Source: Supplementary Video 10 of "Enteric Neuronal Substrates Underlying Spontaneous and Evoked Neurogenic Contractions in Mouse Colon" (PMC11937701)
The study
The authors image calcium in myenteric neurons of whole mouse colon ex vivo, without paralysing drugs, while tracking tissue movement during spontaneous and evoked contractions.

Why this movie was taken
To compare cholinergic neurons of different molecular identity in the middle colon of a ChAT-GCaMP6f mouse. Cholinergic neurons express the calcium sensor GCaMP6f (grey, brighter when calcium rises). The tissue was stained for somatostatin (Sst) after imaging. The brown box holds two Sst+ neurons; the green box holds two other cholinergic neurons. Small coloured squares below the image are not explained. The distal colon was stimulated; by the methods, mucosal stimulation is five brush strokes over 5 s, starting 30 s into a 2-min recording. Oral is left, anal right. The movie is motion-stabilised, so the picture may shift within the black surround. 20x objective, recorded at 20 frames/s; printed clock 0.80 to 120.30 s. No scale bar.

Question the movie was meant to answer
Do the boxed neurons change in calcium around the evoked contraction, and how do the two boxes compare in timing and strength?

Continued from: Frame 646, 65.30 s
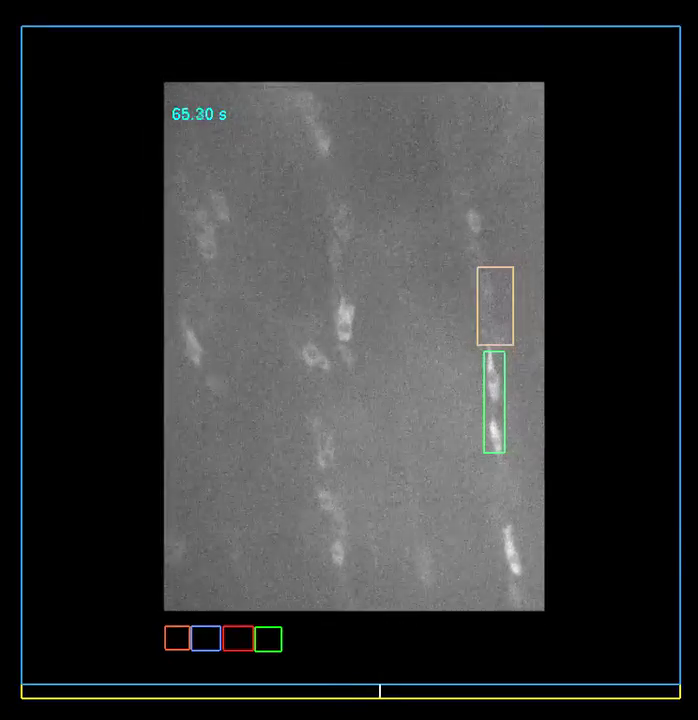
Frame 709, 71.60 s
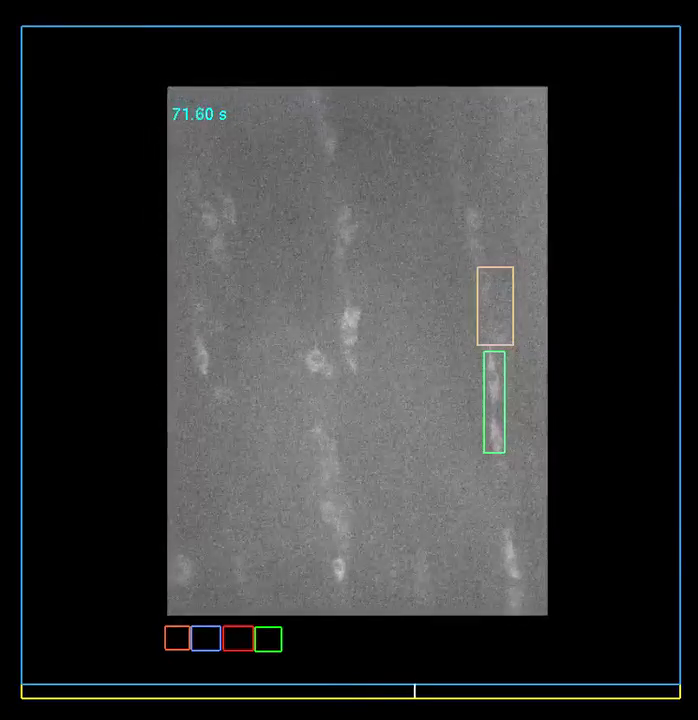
The active anal-side neurons are now losing their drive as the wall keeps relaxing. Both cells of the other cholinergic pair dip by 67.4 s. The one farther from the Sst+ neurons flares again at 68.3 s, then both dim from 69.5 s and are only modestly bright at 71.60 s. The elongated cell beyond them dips, partly recovers and fades on a similar schedule. This suggests shared excitatory input that is waning in bouts, although moving tissue could modulate focus. Firing has probably slowed, not stopped.

The decline is not uniform. A middle-row soma level with that elongated cell sharpens and brightens by about 70 s, while a small neighbour of the larger soma brightens briefly at 70.7 s. Local firing or better focus could explain either. The Sst+ pair remains near background.

The middle row lengthens by a further 3–4%, and the oral-side and anal-side rows draw about 3% closer, ending slightly closer than before the contraction; this supports circular-muscle relaxation with a small longitudinal rebound. These anal-side cells lose calcium only after relaxation began, whereas most neurons fell quiet some 10 s before it, so neither group's visible firing alone sets muscle tone.

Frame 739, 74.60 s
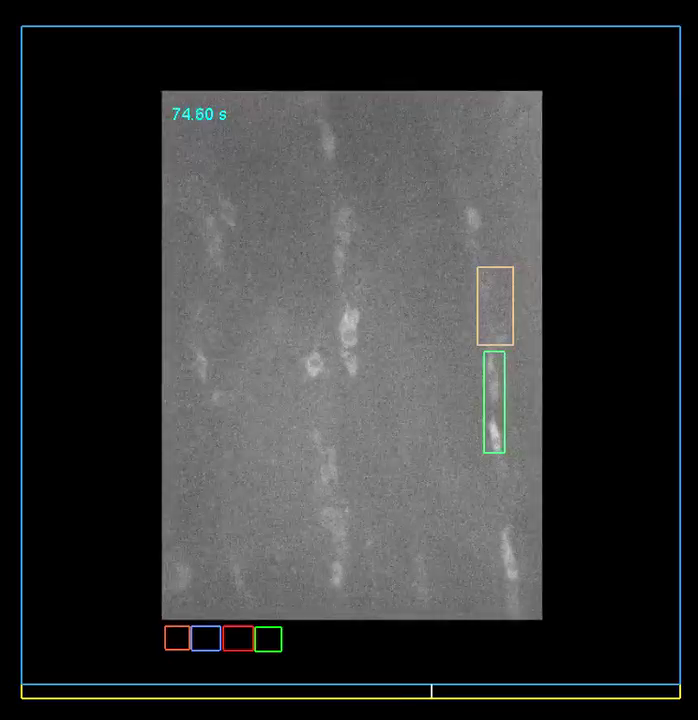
The other cholinergic pair fires another bout, so the decline at 71.60 s was a lull rather than the end of its response. Both cells brighten abruptly between 72.20 and 72.50 s, fast enough for a GCaMP6f rise driven by a spike burst. They then diverge: by 74.60 s the cell nearer the Sst+ neurons has faded, while its partner is still bright. This suggests shared excitatory drive, with different spiking or inhibition in each cell. A small neighbour just beyond them appears briefly at 72.50 s, while the large neuron stays a modest ring, so the bout does not involve the whole network.

The Sst+ pair stays near background, again without a matching rise. At the far side of that pair, a soma in the same row becomes clearer from about 73.7 s, through firing or better focus.

The rows keep their spacing and the middle row lengthens by only about 1%, so relaxation has slowed or paused. This bout produces no visible new shortening.

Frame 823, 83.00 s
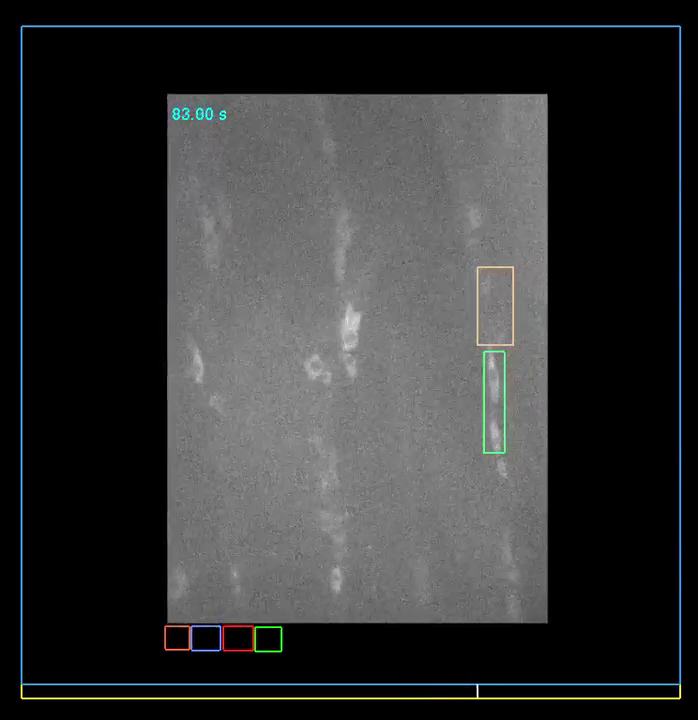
Cholinergic firing has settled into scattered local bouts, while the wall holds near its relaxed length. In the other cholinergic pair, the cell farther from the Sst+ neurons dims by 76.1 s, flares again at 78.8–80.3 s and fades by 81.5 s. Its partner changes less, but is clearer by 83.00 s. Peaks now recur several seconds apart, which fits intermittent synaptic drive or burst firing followed by afterhyperpolarisation; these frames cannot separate the two.

The elongated cell farther along the row has lost its strong signal by 76.1 s and only partly recovers, while a small neighbour just beyond the pair emerges by 80.3 s and persists. The larger soma beside the large neuron also brightens from 80.3 s, but the large neuron stays a modest ring. These differences favour local firing, although an oral-side soma that sharpens late may simply have come into focus.

The Sst+ pair stays near background through the new bout. Row length and spacing change by about 1% or less, so this residual activity produces no clear contraction here.

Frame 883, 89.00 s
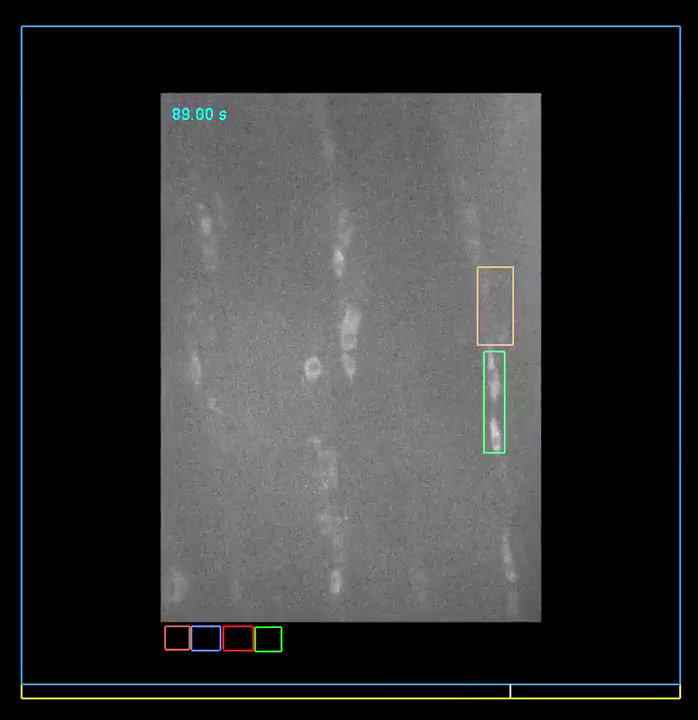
Residual cholinergic firing continues as short bouts, with different cells active in turn while the wall stays near its relaxed length. In the other cholinergic pair, the cell farther from the Sst+ neurons flares at about 86.0 s and is dim by 88.1 s, then both cells brighten by 89.00 s. The elongated oral-side soma also flares at 86.0 s and fades by 86.9 s. Brief shared input to two separated rows could explain that match, but one coincidence cannot establish it, and the oral-side soma rises only weakly at 89.00 s.

The larger soma beside the large neuron falls sharply by 83.9 s and does not regain its peak, so its bout has ended. A compact soma further along the middle row emerges from 86.0 s and brightens steadily to 89.00 s, while nearby cells change little, favouring its own calcium rise over focus. The small neighbour beyond the pair fades.

The Sst+ pair stays near background. Row length and spacing barely change, so these bouts still produce no visible contraction here.

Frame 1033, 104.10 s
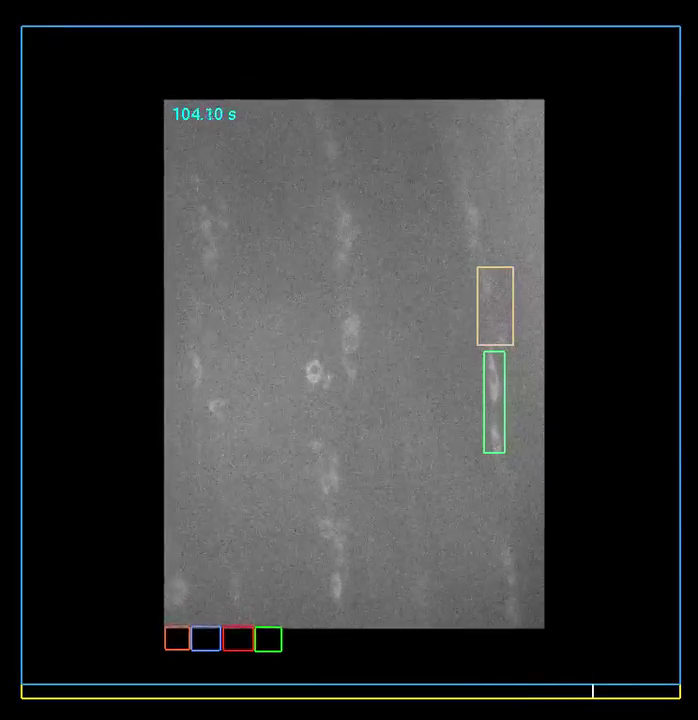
Residual cholinergic firing continues in bouts but is sparser by 104.10 s, while the wall stays near its relaxed length. The elongated oral-side soma flares briefly at 89.9 s without a matching flare in the other cholinergic pair. In that pair, the cell nearer the Sst+ neurons sinks to its resting level by about 95 s. The cell farther from the Sst+ neurons then leads the next bout, brightening at about 96.5 s and again near 99 s, while its partner is clearly bright only by about 101 s. The elongated cell farther along that row also flares at 98.9 s, and the elongated oral-side soma at 101.7 s. By 104.10 s these have faded, although the partner is still modestly raised. The oral-side soma thus coincides with activity in the pair only some of the time, so intermittent shared input remains plausible but must be partial, with timing that differs between cells.

The compact middle-row soma loses its peak by 91.4 s, so its calcium rise was transient. Late ring-like outlines, including the large neuron's rim, point to resting cells in better focus. Faint Sst+ outlines are visible from 96.5 s, but their signal stays at its pre-stimulus level and shows no bout. Row spacing barely changes.

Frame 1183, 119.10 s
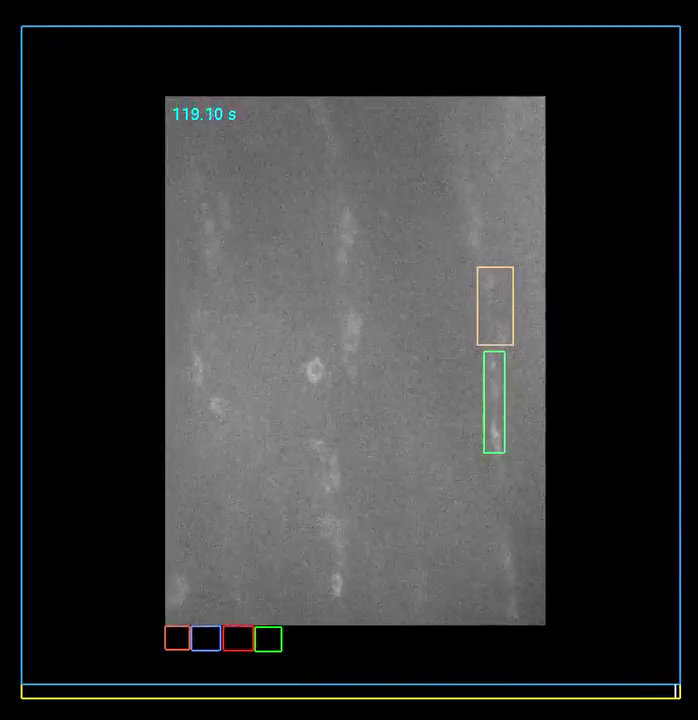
Low-level cholinergic firing continues in bouts nearly to the end of the recording, without renewed contraction. In the other cholinergic pair, the cell farther from the Sst+ neurons brightens at 106.5 s and both cells are dim by 111.6 s. The farther cell brightens again from 114.0 s and its partner peaks just after, at about 115 s; both fade by 119.10 s. The elongated oral-side soma brightens weakly at 114.0 s but is dim by 116.7 s, when the elongated cell farther along the anal-side row is bright. This further coincidence fits intermittent, partial shared input, with cells differing in how long they respond. The large neuron stays a steady ring, so the network is not broadly recruited.

The Sst+ outlines stay faint, at their pre-stimulus level, through these bouts. Overall, the other pair rose strongly at the onset of the contraction and kept firing in bouts after relaxation. The Sst+ pair showed only a weak, later signal, from about 41 s to 54 s, which ended with the main burst and did not return.

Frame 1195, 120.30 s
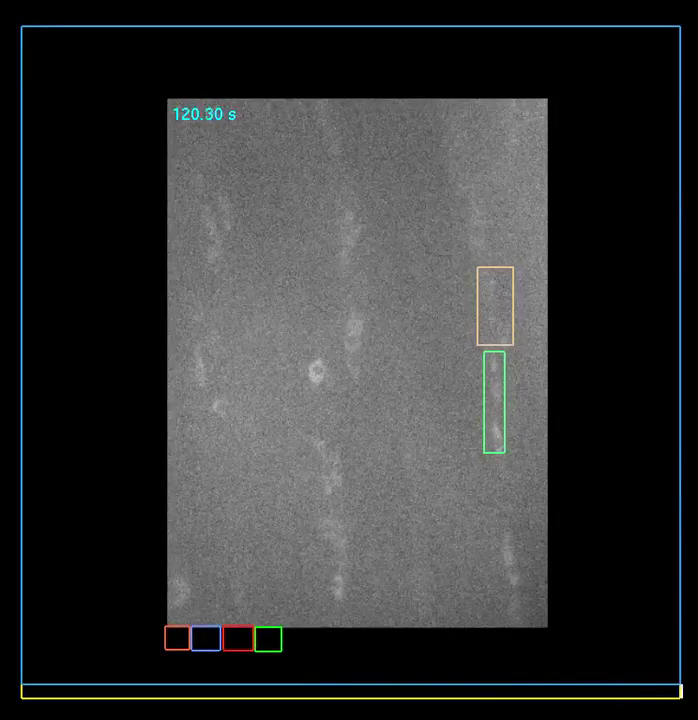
The circuit ends the recording in low-level activity, with no new burst in either boxed pair and no sign of another contraction. Between 119.10 and 120.30 s both cells of the other cholinergic pair stay only modestly bright after their last bout. The elongated cell farther along the anal-side row becomes gradually clearer from 119.40 s. That may be a small calcium rise of its own, but image grain changes over the same second and a slight focus shift could also contribute, so it is weak evidence of firing. The large neuron keeps its steady bright rim and dark nucleus, consistent with calcium well below its evoked peak.

The Sst+ somata remain faint outlines. The wall shifts slightly, but row length and spacing hold within about 2% of their pre-stimulus values. About 90 s after the expected stimulus, scattered activity therefore persists without visible shortening, and the contrast between the pairs stands: an early, strong response followed by repeated bouts in one, and a single weak, later rise confined to the contraction in the other.

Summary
Cholinergic myenteric neurons in three ganglion rows were mostly at rest before the stimulus, apart from sparse calcium rises, clearest in the far-end cell of the other cholinergic pair (21.3 s). Mucosal stimulation of the distal colon, expected at 30–35 s but not visible, probably excited them through ascending interneurons. After a weak prelude near 35.6 s, a selective burst began at 36.8–37.4 s, led by the large neuron beside the middle row and a far-end soma of that row. More cells joined by 38.6 s. Acetylcholine from motor neurons would then contract the muscle, though these frames cannot identify which cells are motor neurons. Circular shortening began at about 37.4 s, at most half a second after the first calcium rises. It reached 6% at 40.1 s and about 10% at 53.3 s, while the rows spread by about 5–7%. Most neurons fell quiet together at 51–52 s, yet shortening peaked near 58 s at about 11%. The wall lengthened clearly from 62–65 s, retained about 2–3% shortening at 74.6 s and was near its starting length by 120.3 s. Scattered bouts continued almost to the end without clear new shortening.

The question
Both pairs change, but very differently. The other cholinergic pair responds early and strongly: both cells pass half their peak at about 38.3 s, as shortening proceeds, reach the display's limit, drop at about 52 s, are bright again around 60–65 s and fire bouts until about 117 s. The Sst+ pair shows a weak, later rise. The cell farther from the other pair rises from about 41 s to nearly three times its resting contrast by 43 s; the nearer one appears briefly at 40.1 s and is steadily raised from about 45.5 s. Both hold to about 51 s, then decline, and they join no later bout. The Sst+ rise is thus roughly 3 s or more later and no more than about a quarter as strong. It probably reports calcium, because quiet neighbours changed less and one Sst+ cell dropped together with the network, but focus may contribute. Two cells per group cannot establish a rule for either type.

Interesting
Neuronal calcium and muscle length separate. Most cells shut down at 51–52 s while the wall stays contracted for about 10 s more, and the other pair's later bouts produce no visible shortening. These cells may be interneurons, inhibitory input may oppose the later bouts, or tone may outlast firing. The separation is fairly certain; its cause is not. Blocking nitrergic and purinergic transmission while tracking the wall, then staining the same cells, would test this.

The shutdown is nearly simultaneous across rows but spares the larger soma beside the large neuron, which stays bright until about 55 s. Shared loss of drive or arriving inhibition fits the timing; the exception suggests cell-specific input or intrinsic properties. I am confident of the timing, but not the mechanism. Intracellular recording, plus marker staining, could separate these.

In the late bouts, the far-end cell of the anal-side pair fluctuates with the elongated oral-side soma and with the elongated cell beyond it (correlation about 0.4 for each, above time-shifted data), but hardly with its own boxed partner (about 0.2, not distinguishable from chance). Input may therefore be shared by a subset spread over rows rather than by neighbours. Confidence is moderate, because few events were seen. Repeating this on full-rate traces, then applying hexamethonium, would test it.

